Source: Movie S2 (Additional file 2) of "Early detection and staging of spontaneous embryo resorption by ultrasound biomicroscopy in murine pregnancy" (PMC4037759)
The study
The authors follow pregnancies of wild-type C57BL/6 mice with repeated ultra-high frequency ultrasound of anaesthetised females, and compare conceptuses classed as undergoing spontaneous resorption (numbered R1 to R23) with normal littermates.

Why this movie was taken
It shows live scans on day 9 of pregnancy (day 5 is defined as the day implantation sites are first seen). Left panel: a conceptus labelled "Normal embryo". Right panel: two neighbouring conceptuses, labelled R16 and R17, from one female. No treatment and no fluorescent marker: the image is greyscale ultrasound, where brightness is echo strength and fluid appears dark. The transducer was 30-70 MHz, set to 50 MHz. The ruler at the right edge is in mm (to 10 mm). No clock is seen in the supplied frames, and frame interval and playback speed are not stated. Red arrows and text were added by the authors.

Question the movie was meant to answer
On day 9, how do R16 and R17 compare with the normal embryo in size, visible anatomy and heartbeat?

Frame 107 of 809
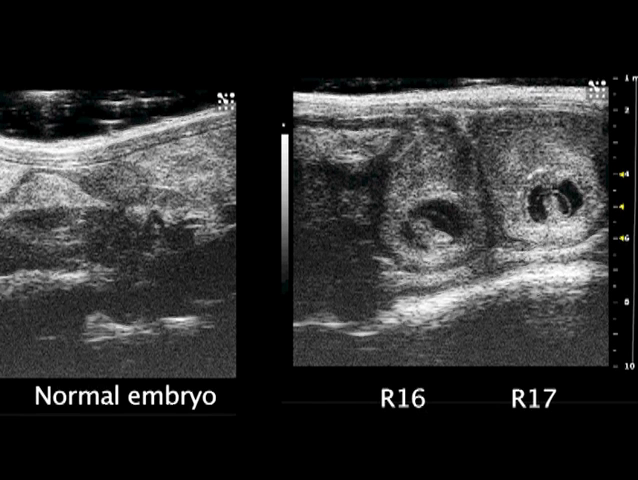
The system is a pregnant mouse uterus in which each conceptus occupies its own implantation site. Maternal decidua, transformed from uterine stroma, encloses the embryo, its membranes and their fluid-filled cavities. In normal mouse pregnancy at around this stage, the embryo is turning and forming its body plan, the heart has begun to beat, and exchange is shifting from the yolk sac toward the developing chorioallantoic placenta. Growth therefore increasingly depends on a working circulation. If the embryo fails, the mother can resorb that site while its neighbours continue. The scan asks whether R16 and R17 already lag behind a normal littermate in size, anatomy and heartbeat.

At this moment, R16 and R17 remain intact implantation sites: echogenic tissue, probably mostly decidua, surrounds a dark fluid space roughly 1.5–2 mm across in each. In R16, a small mass of tissue lies against one side of a crescent of fluid; in R17, tissue projects into the cavity beneath a thin arched echo, possibly a membrane. These masses probably include the embryos, but head, trunk and heart cannot be distinguished. Both cavities persist, so neither conceptus has collapsed, though a still frame cannot show whether a heart beats. The normal side shows maternal tissue without a recognisable embryo in this plane, so the comparison cannot yet be made.

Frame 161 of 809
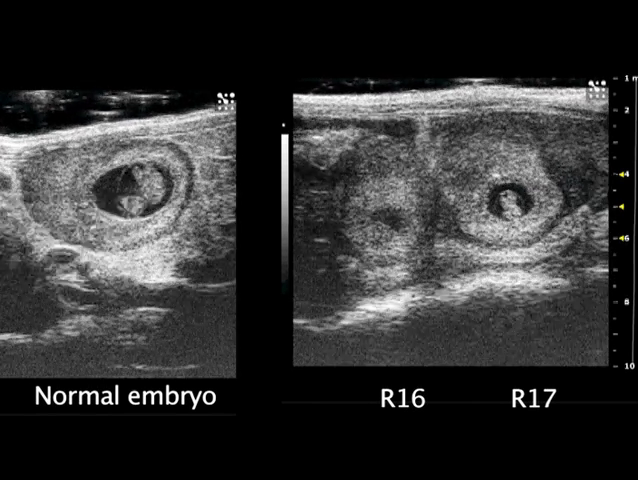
The normal conceptus now shows the organisation expected of a healthy day 9 site: a broad decidua encloses a fluid cavity about 2.5 mm across (if both panels share a scale) in which a sizeable embryo lies. The scan plane moves from solid decidua into the cavity, so the apparent opening and filling are successive sections, not growth. The embryo forms at least two rounded tissue masses with thin echoes between them, probably different parts of a folded body cut together, lying away from the thickest decidua, which is probably the mesometrial, placenta-forming side.

R16 and R17 slide sideways together for a few frames and slide back, probably one maternal breath. During it R16's embryonic mass drops out and a bar of tissue crosses R17's cavity, and both return to nearly their former sections, so the uterus moved and neither conceptus contracted. R17's column then broadens at one flank until tissue fills the pocket beneath its arched membrane, so its body is small but more than a single rod. R17's cavity is about 1.75 mm at its widest and 1.4 mm by the end, and R16's fades to a dark patch, because the plane is leaving both. That is consistent with delayed growth in R17, but no heartbeat can yet be judged in any of the three.

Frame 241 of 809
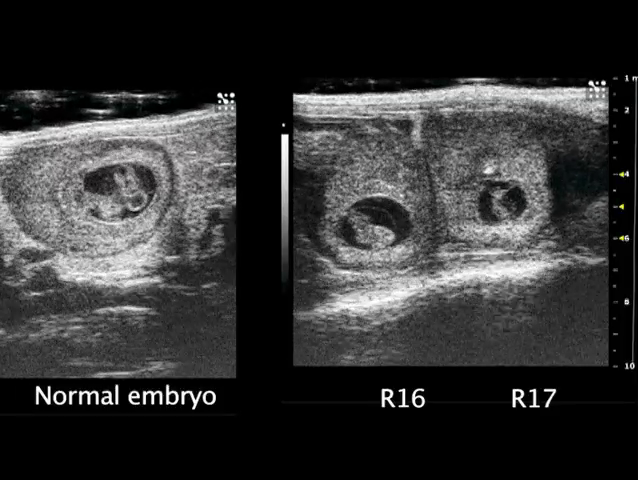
The two suspected resorption sites still hold fluid and embryonic tissue, so neither has collapsed into a solid decidual mass. R17's cavity vanishes into tissue twice and returns, and R16's is lost for longer and then returns, as the plane sweeps out and back; a sideways slide of both sites, probably a maternal breath, falls between. Nothing biological changed that fast.

R16 now has a cavity about 2.2 mm across, close to the normal site's 2.3 mm if the panels share a scale, so cavity size alone would not mark it as failing. Its contents look simpler: one compact, rounded mass a little over 1 mm wide lies against the wall, and a thin curved echo, probably amnion or yolk sac, crosses the fluid. The normal embryo alternates between two rounded masses and several folded parts as it too is carried through the plane, and one part is a small ring around a dark lumen, possibly neural tube, heart or a membrane vesicle.

R17 spans about 1.6 mm at the end, up to about 1.75 mm where the plane passes nearest its middle. Its tissue now runs obliquely across the cavity toward the wall beneath a short, strong echo, leaving fluid pockets on either side, so the small embryonic mass and its membranes probably reach both poles of the chamber. R17's sparse contents strengthen the case for its growth lag. Heartbeat remains unresolved in all three.

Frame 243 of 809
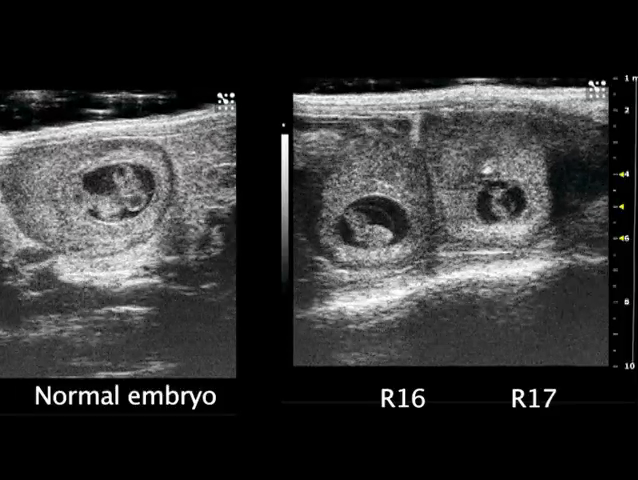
None of the three conceptuses visibly changes its biology across this two-frame step. R16 and R17 drift together with their surrounding decidua by a few hundredths of a millimetre, which points to maternal or plane movement rather than embryonic movement. R16 keeps its compact mass and thin curved membrane, and R17 keeps its tissue band between fluid pockets, so neither shows a separate flicker that could be read as a heartbeat. That is not evidence of cardiac arrest, because two frames can miss a beat and the heart may lie outside the plane.

The normal embryo keeps the small ring noted earlier, and its lumen stays dark with only slight greying, far less than a chamber emptying should give. Over the preceding frames at this plane the ring darkened most as the whole site slid sideways, probably with a maternal breath, and did not open and close rhythmically. A neural tube, brain vesicle or membrane vesicle therefore fits at least as well as a beating heart chamber.

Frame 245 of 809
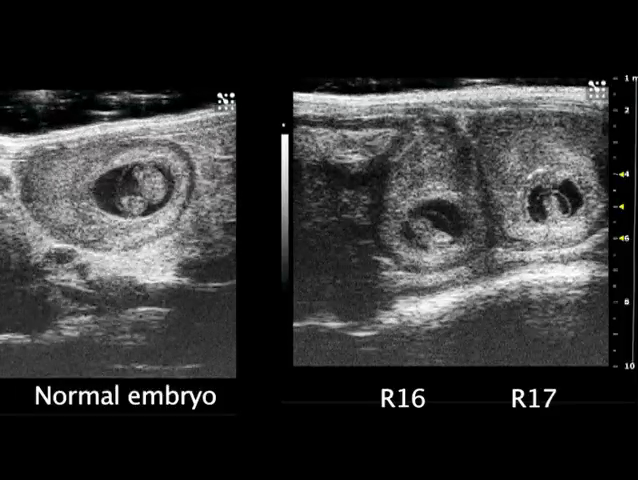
The three conceptuses have not changed: both scans jump at once within a single frame, the right panel back to the section with which it opened and the normal panel back to its section just after the embryo first appeared. The footage is being replayed, so nothing here reports embryonic movement, a heartbeat or the persistence of either cavity over time.

The section does allow the anatomy to be compared again. The normal embryo fills much of its roughly 2.4 mm cavity with two rounded, well-defined masses, probably separate body regions of a folded embryo cut together, lying away from the thickest decidua. R17 holds a much thinner tissue column rising from one wall, with a delicate arched membrane dividing inner from outer fluid. This is probably amnion or yolk sac, so at least some membrane organisation persists despite the small embryonic mass.

R17's cavity measures about 1.7 mm here and R16's about 1.9 mm, whereas a moment earlier they measured about 1.6 and 2.2 mm, so their size difference depends partly on plane. The sparse contents of R17 remain the stronger sign of delay.

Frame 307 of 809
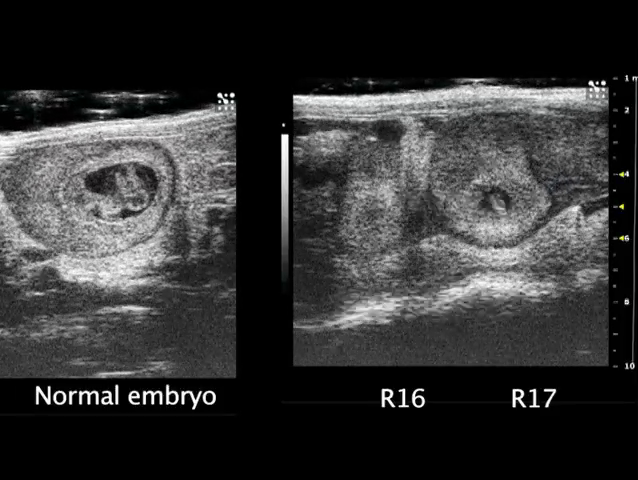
R17 again shows a small, simple body as the replayed scan moves from the middle of the conceptus to its edge. One tissue column rises from the wall opposite the thicker decidua and the strong echo, closely capped by the arched membrane; its flank then broadens until tissue fills the pocket under the membrane, and finally the mass rounds off within a ring of fluid. The embryonic pole probably keeps its normal place away from the placental side, as expected before turning: in the authors' scans of normal day 8 conceptuses the embryo also lies across the cavity from a strong echo labelled ectoplacental cone. Growth or folding therefore seems to lag within a correctly laid-out chamber. A brief sideways slide of both sites, probably a maternal breath, interrupts the sequence. The final narrowing of R17's cavity from about 1.7 to 1 mm, and the loss of R16's cavity, follow the plane leaving them as the decidua changes section too; neither site is collapsing.

The normal embryo passes from two rounded masses to several connected folds, back to two masses and then to folds again, within about 2.3 mm of cavity. Its outlines switch between sections with small shifts of the whole site, so a heartbeat cannot be confirmed or excluded in any conceptus.

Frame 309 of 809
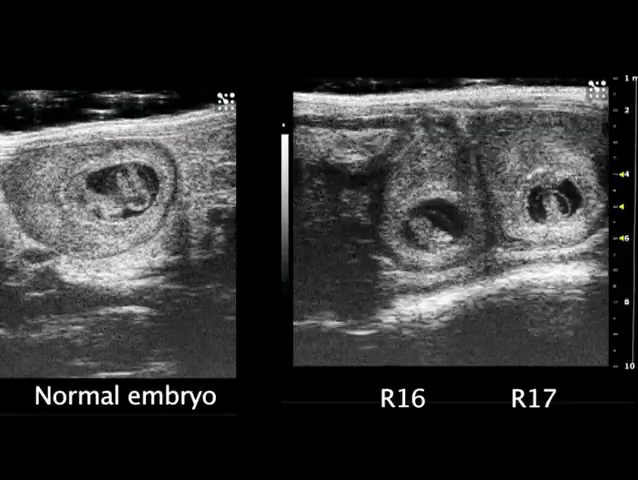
R16 and R17 have not refilled: the right-hand scan jumps within one frame back to its opening section, so the same recording is running again. This shows nothing new about whether either cavity persists; the evidence that R16's earlier loss was the plane leaving its cavity is that the surrounding decidua changed section with it.

With both sites cut together, their cavities are nearly equal, about 1.9 mm for R16 and 1.8 mm for R17, against 2.3 mm in the normal site if the panels share a scale. R16 is probably cut off-centre here, because it reached about 2.2 mm earlier, whereas R17 has not been seen wider than this. Embryonic tissue separates them too: R16 holds a broad, compact mass against the wall, with a faint curved echo in the fluid, while R17 has a column only about 0.5 mm wide in this section. R17's arched membrane, probably amnion or yolk sac, still separates inner from outer fluid, so its compartments are present despite its lagging growth.

The normal embryo runs on without a jump and barely changes, and no heartbeat can be judged in any of the three.

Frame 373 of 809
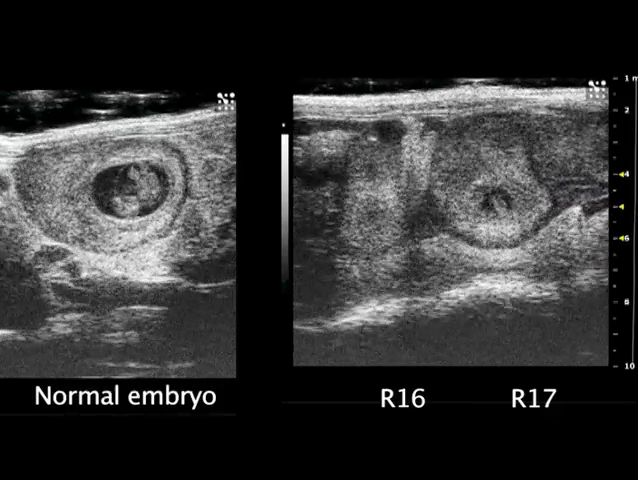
R17 again shows its membrane compartments. The arched membrane persists over the tissue column through successive sections, so it is a dome-like sheet rather than a strand, consistent with amnion or yolk sac partly enclosing the small embryonic mass. The column broadens at one flank midway, and toward the edge of the site membrane and tissue come together while fluid outside remains, until only about 1 mm of cavity is left. R16's fluid fades first, leaving decidua. Both changes follow the plane leaving the cavities, not collapse. This is the same sweep replayed, including the brief sideways slide of both sites that is probably a maternal breath, so it gives no independent confirmation.

The normal embryo shows its connected folds and the small ring with a dark lumen, and then jumps back to two rounded masses where its own recording restarts; the jump is an edit, not turning of the embryo. In either section it fills much of its roughly 2.4 mm cavity, showing the fuller body R17 lacks. No rhythmic motion at a fixed site identifies a heart in any conceptus.

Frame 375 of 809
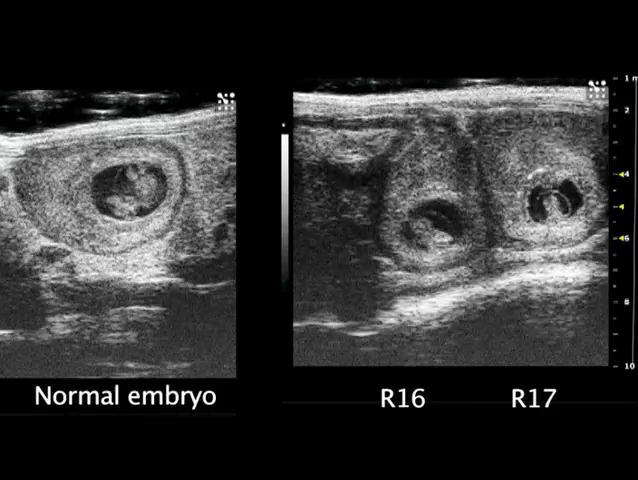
R16 and R17 have not regained their cavities: the scan has jumped back to its opening paired section, a replay of the same recording, so nothing here reports a change in either conceptus.

R17 again shows its fluid compartments in this section. Its thin membrane arches close over the tip of the roughly 0.5 mm tissue column and curves down along one side, enclosing a fluid pocket there, while fluid on the other side lies nearly against the column. This asymmetric partition fits amnion or yolk sac, though which is uncertain. R16 carries a broader wall-attached mass, so the neighbours probably differ in embryonic growth or orientation despite similar cavities in this section, about 1.9 and 1.7 mm.

The normal embryo keeps its two fuller masses with only slight shifts. Heartbeat remains undetermined in all three.

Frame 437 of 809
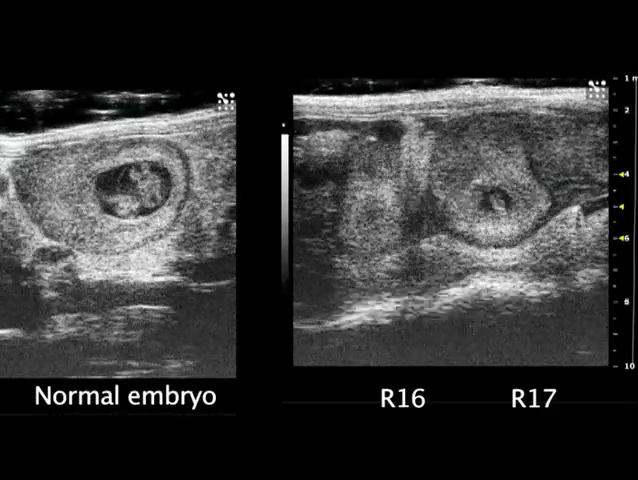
R17's embryonic tissue lies within a rounded, fluid-filled chamber, which the plane crosses from near its middle toward one end. The crossing is not steady: both sites first slide sideways and back, probably with a maternal breath, and for those few frames R16's mass drops out and a bar of tissue spans R17's cavity. R17's cavity then narrows slowly from about 1.7 to 1.5 mm and quickly to about 1 mm, as a plane running off the curved end of a chamber would give. The decidual outline also changes, and R16 drops out of the section, so collapse is a poor explanation.

Along the way, R17's column broadens at one flank beneath the membrane before ending in a blunt, rounded tip with fluid on three sides. That is a little more tissue than the narrow column suggests, but still a small or poorly elaborated embryo. Because this is the same sweep again, it adds no independent evidence.

The normal embryo is first seen as connected folds with the small ring, then jumps back to two broad masses where its recording restarts, and returns to folds, all within about 2.4 mm of cavity. No heartbeat can be separated from these section changes, nor judged in R16 or R17.

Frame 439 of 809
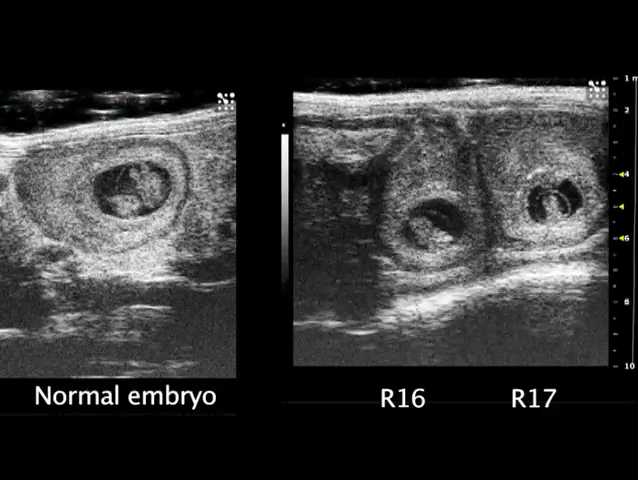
R16 and R17 have not refilled or moved. The scan has jumped back to the paired section already seen at 309 and 375 while the normal panel runs on almost unchanged, so this is probably the same sweep replayed and adds no evidence that either cavity persists over time.

The section does show that each conceptus lies within its own decidua, with a dark seam between neighbours. Such separation would let the mother's tissue respond to one failing site without involving the next. R16's tissue is less simply flattened against the wall than I described: its broad mass projects into the cavity, with a large fluid space on one flank and a narrower, greyer pocket on the other. R17's column is only about 0.5 mm wide under its arched membrane, so R16 probably holds more embryonic tissue, although the two may be cut at different angles. The normal embryo still fills more of its cavity, and no heartbeat can be judged in any of the three.

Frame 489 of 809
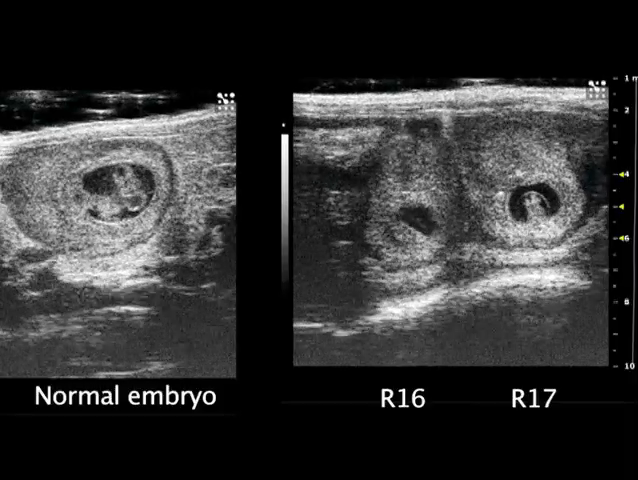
R16 keeps part of its fluid space while its embryonic mass briefly disappears and returns, so its cavity is intact and the plane is moving across it. R16's fluid shrinks to a patch about 1.1 mm wide and its mass drops out, just as both sites slide sideways together and a bar of tissue spans R17's cavity. The sites then slide back, and about 1.5 mm of fluid reappears beside the mass before narrowing again. A maternal breath shifting the uterus through the plane fits this better than any contraction of R16, because R17 and both deciduas move too. The same movement occurs at the same point in every replay of this recording, so it is one event and not a repeated one.

R17's membrane is again clear over its column after the disturbance. The column then broadens at one flank and comes to lie closely under the membrane, leaving an outer fluid ring in a cavity about 1.6 mm across; no clearly separate body region can be named. The normal embryo's masses give way to broader connected tissue with the small dark lumen within roughly 2.2 mm of cavity, another section of the same replayed scan. Such bulk motion would mask a heartbeat, so none can be judged.

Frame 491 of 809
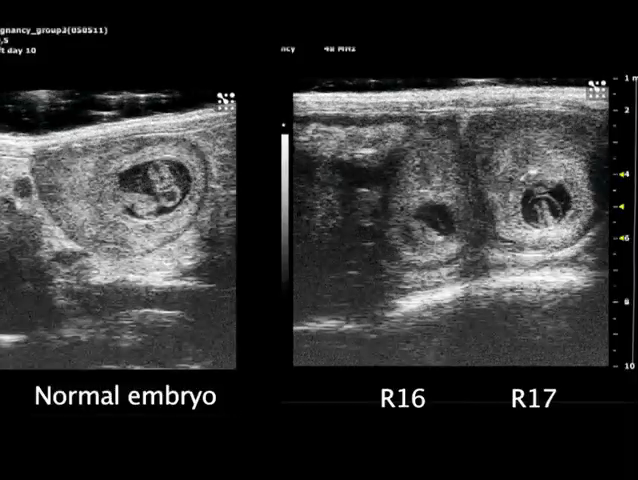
The three conceptuses are not at a later stage: both scans jump together as scanner text appears, so an edit explains the change and no movement or heartbeat can be read from it. R16 and R17 are shown at a section from the same recording, close to the moment when the sites slide back after the probable breath.

The normal embryo has the most elaborate body. A lobed mass and a second broad mass lie within about 2.3 mm of cavity, joined beside a rounded wall around a darker lumen roughly 0.4 mm wide. A similar lumen sat in the same place relative to the embryo in the moving scan, so this is probably a real hollow structure: heart chamber, brain vesicle or membrane sac. Rhythmic change there would favour the heart.

R17's arched membrane stands off its narrow column, with fluid on both sides, in about 1.6 mm of cavity. R16 shows only about 1.2 mm of fluid beside wall tissue, probably an off-centre cut.

The normal scan's partial label reads "day 10", but this need not mean an older embryo: in another of the authors' movies, scans they call day 10 carry scanner labels of day 11 and day 11,5. The scanner count therefore probably runs about a day ahead, and the label fits the authors' day 9.

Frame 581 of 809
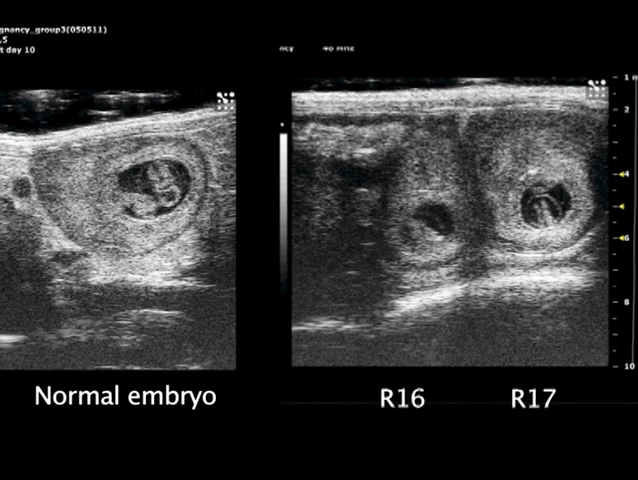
All three conceptuses keep exactly the same form through this interval because the image is held on a single still; even the fine echoes of decidua and fluid do not change. The stillness therefore says nothing about any heart, and it offers no chance to recognise a beat. Mouse embryos at about this age have heart rates near two beats per second (about 109 per minute in culture, PMC3229565), which only a running scan could show.

The still does let the anatomy be read more carefully. The normal embryo shows its lobed body and the small walled lumen beside it; heart, brain vesicle and membrane sac all remain possible. R17 shows its narrow column under the arched membrane, with fluid on both sides. R16 shows about 1.2 mm of fluid against a bright-edged mass with a darker core, which is probably embryonic tissue and not only wall, as I described it at 491.

Neither arrest nor a living heartbeat can be inferred for R16 or R17 from this section.

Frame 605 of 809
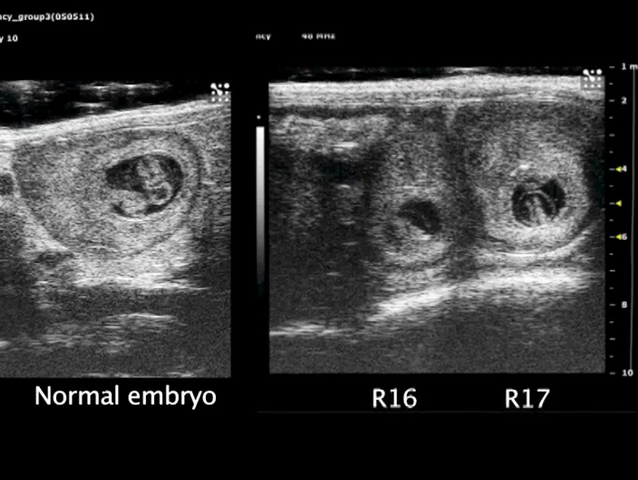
None of the three conceptuses can change here, because the movie is zooming slowly into the same still image: the ruler, decidua and embryos enlarge by the same few per cent. Against that ruler, fluid spans about 2.3 mm in the normal site (if the panels share a scale), 1.6 mm in R17 and 1.2 mm in R16 in these sections. The constancy of those values comes from the still and is not evidence that fluid is being maintained.

The normal embryo's lobed mass and small walled lumen, R17's narrow column beneath the arched membrane, and R16's bright-edged mass against the fluid are all as before, so no heart can be identified. The stillness of R16 and R17 does not show arrest; the normal embryo, whose heart presumably beats, looks equally still here.

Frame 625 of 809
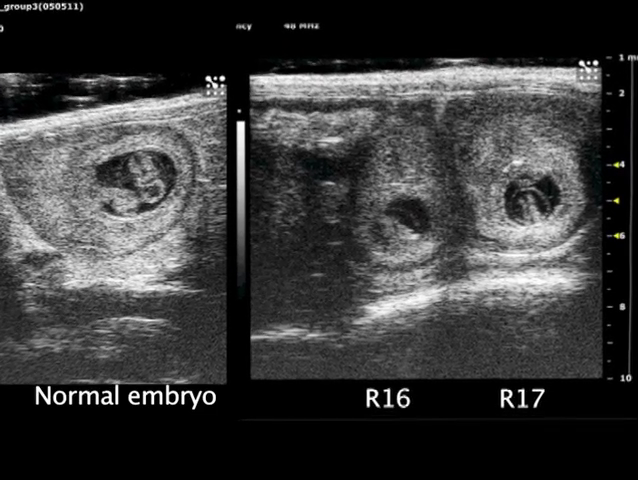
None of the three conceptuses can be seen to change: the same still is being enlarged, down to the fine echo texture of the decidua. Measured against the enlarging ruler, the cavities remain about 1.2 mm in R16, 1.6 mm in R17 and 2.3 mm in the normal site if the panels share a scale. The normal embryo's walled lumen, R17's membrane over its column and R16's mass against the fluid keep their outlines for the same reason, so the stillness says nothing about any of the three hearts, or about whether fluid is being lost.

R16's decidua also looks narrower than R17's, about 2.4 against 3.8 mm. Weaker decidual growth could explain that, but an off-centre cut, which would shrink cavity and decidua together, is at least as likely.

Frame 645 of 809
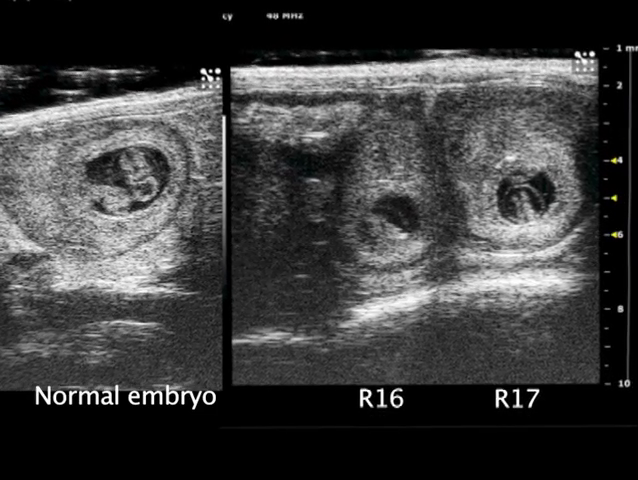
None of the three conceptuses visibly changes. Against the enlarging ruler, the fluid cavities remain about 1.2 mm in R16, 1.5 mm in R17 and 2.2 mm in the normal site if the panels share a scale. R16's bright-edged mass and the fine echoes in its decidua keep the same pattern throughout. In live tissue, breathing and blood flow would normally disturb such echoes, so this strengthens the case for a held image, at least of R16. Its stillness therefore says nothing about cardiac arrest, nor can a heartbeat be judged in R17 or the normal embryo.

R16's narrow decidua needs a further caution beyond the off-centre cut I raised at 625. On the side away from R17, its margin fades into a dark region beneath strongly echoing tissue, probably gut or neighbouring uterus casting an acoustic shadow. Some decidua may be hidden there, so this width is weak evidence of poor decidual growth.

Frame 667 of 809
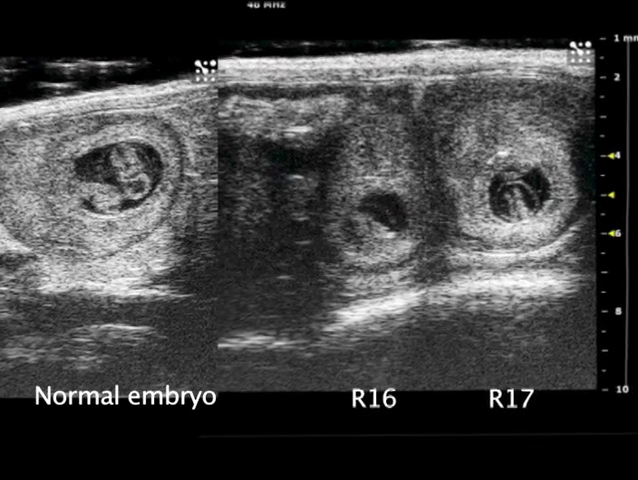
None of the three conceptuses visibly changes. Against the enlarging ruler, the fluid cavities stay near 1.2 mm in R16, 1.6 mm in R17 and 2.3 mm in the normal site if the panels share a scale. R17's membrane still arches over its narrow column, R16's bright-edged mass keeps its outline, and the normal embryo's lobed body and walled lumen neither shift nor pulse. The echo pattern of R16's decidua also persists, which again favours a held image, so no heartbeat can be judged. The normal site now abuts R16's side only because the two panels have been brought together; they remain separate scans.

The larger view shows a thin darker band following the outer curve of the normal decidua, probably uterine muscle or the decidual edge. A comparable layered margin curves around the deep side of R17, so its maternal envelope still looks organised despite the small embryonic mass. R16's margin is less clear, but the shadow beside it and an off-centre cut could explain that.

